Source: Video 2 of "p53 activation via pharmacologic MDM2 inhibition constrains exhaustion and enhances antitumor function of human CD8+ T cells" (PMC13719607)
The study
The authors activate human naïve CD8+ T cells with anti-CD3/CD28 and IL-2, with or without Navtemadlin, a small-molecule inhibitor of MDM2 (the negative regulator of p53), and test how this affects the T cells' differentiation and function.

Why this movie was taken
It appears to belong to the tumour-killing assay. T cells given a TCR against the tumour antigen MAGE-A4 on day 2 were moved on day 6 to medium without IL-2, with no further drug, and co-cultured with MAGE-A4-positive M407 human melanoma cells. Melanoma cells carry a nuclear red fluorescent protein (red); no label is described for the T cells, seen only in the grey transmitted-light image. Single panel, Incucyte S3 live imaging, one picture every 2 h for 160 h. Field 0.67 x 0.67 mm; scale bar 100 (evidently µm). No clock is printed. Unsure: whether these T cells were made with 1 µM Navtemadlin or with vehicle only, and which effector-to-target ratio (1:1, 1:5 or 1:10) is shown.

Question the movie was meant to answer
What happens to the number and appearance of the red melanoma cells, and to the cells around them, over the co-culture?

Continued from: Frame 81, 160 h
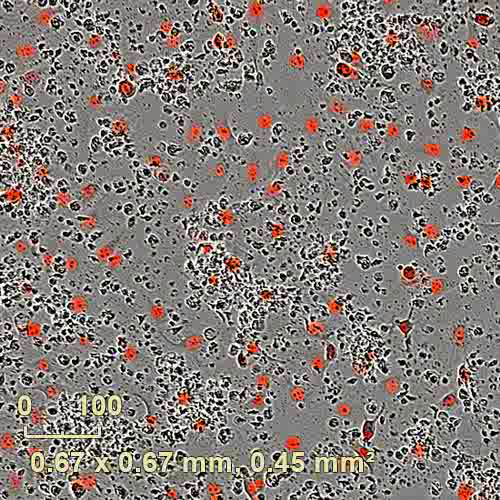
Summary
Melanoma cells display MAGE-A4 peptide on HLA class I. In general, CD8+ T cells recognising it kill by perforin and granzymes, and can divide on that signal. At 0 h small round cells, most likely T cells, already crowded around and outnumbered roughly 235 fluorescent targets. By 20–28 h many melanoma cells had flattened, while others rounded up; probable mitoses and deaths overlapped, so numbers held until about 36 h.

The balance then tipped. Flat targets thinned between 36 and 56 h, and fluorescent clumps lost their signal up to about 80 h, while small, non-fluorescent bodies rose by about a quarter by 54 h and then levelled off. T cells probably expanded without added IL-2, though debris may add to the gain.

From 80 to 120 h losses slowed, with local probable deaths in T-cell clumps (102–120 h). From 120 to 160 h numbers were flat, because lightly contacted melanoma cells survived and divided (128–160 h), roughly replacing losses.

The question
The movie answers this partly. Fluorescent bodies fall by about 40% between 28 and 80 h, by another fifth to 120 h, then stay level at roughly 110; clearance fails. Targets go from T-cell-crowded (0 h), through flat, pale nuclei with many rounded cells (28 h), to scattered survivors with compact, bright nuclei (80–160 h). Surrounding small cells increase and clump by 80 h. Lost fluorescence can reflect death, detachment, masking or reporter loss, and T cells are unlabelled.

The study's other movie starts at similar densities of both cells, yet its melanoma nuclei roughly double to a near-confluent layer by about 60 h and decline only later, as small cells multiply. Tumour growth is therefore restrained far earlier here. Similar starting densities point to different T cells rather than a different ratio, and T cells outnumbering targets fits 1:1 best, but which movie had Navtemadlin is not stated. There is no tumour-only control, so the share of loss due to T cells stays open.

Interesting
1. Dividing survivors mostly lie outside dense T-cell clumps, and one target covered at 122 h was intact at 124 h. In other melanoma models most single T-cell contacts fail to kill, and targets recover unless hits follow quickly (PMC8410835). Lost antigen or HLA, or T-cell dysfunction, could also protect them. Division is fairly certain; the cause is not. Label T cells, track contact time per target, and stain survivors for MAGE-A4 and HLA class I; rechallenge them with fresh T cells.

2. One target seems to balloon with diffuse reporter at 118 h, then pale and vanish by 122 h. This suggests late lytic death, perhaps through gasdermin E, which granzyme B or caspase-3 can cleave (PMC12187758), or secondary necrosis. Confidence is moderate for lysis, low for mechanism. Add a membrane-impermeant dye and caspase reporter, image every few minutes, and delete gasdermin E.

3. Attached nuclei are about 30–50% brighter at 74–80 h than at 28 h and about 75% brighter at 160 h, while in the other movie they gain only about a quarter to a third. Selection of bright cells, less spreading or IFN-γ-induced change could explain it; display scaling that differs between movies is not excluded. Confidence is moderate for the change, low for the cause. Quantify raw integrated nuclear intensity and area with lineage tracking, with IFN-γ receptor blockade and tumour-only controls.

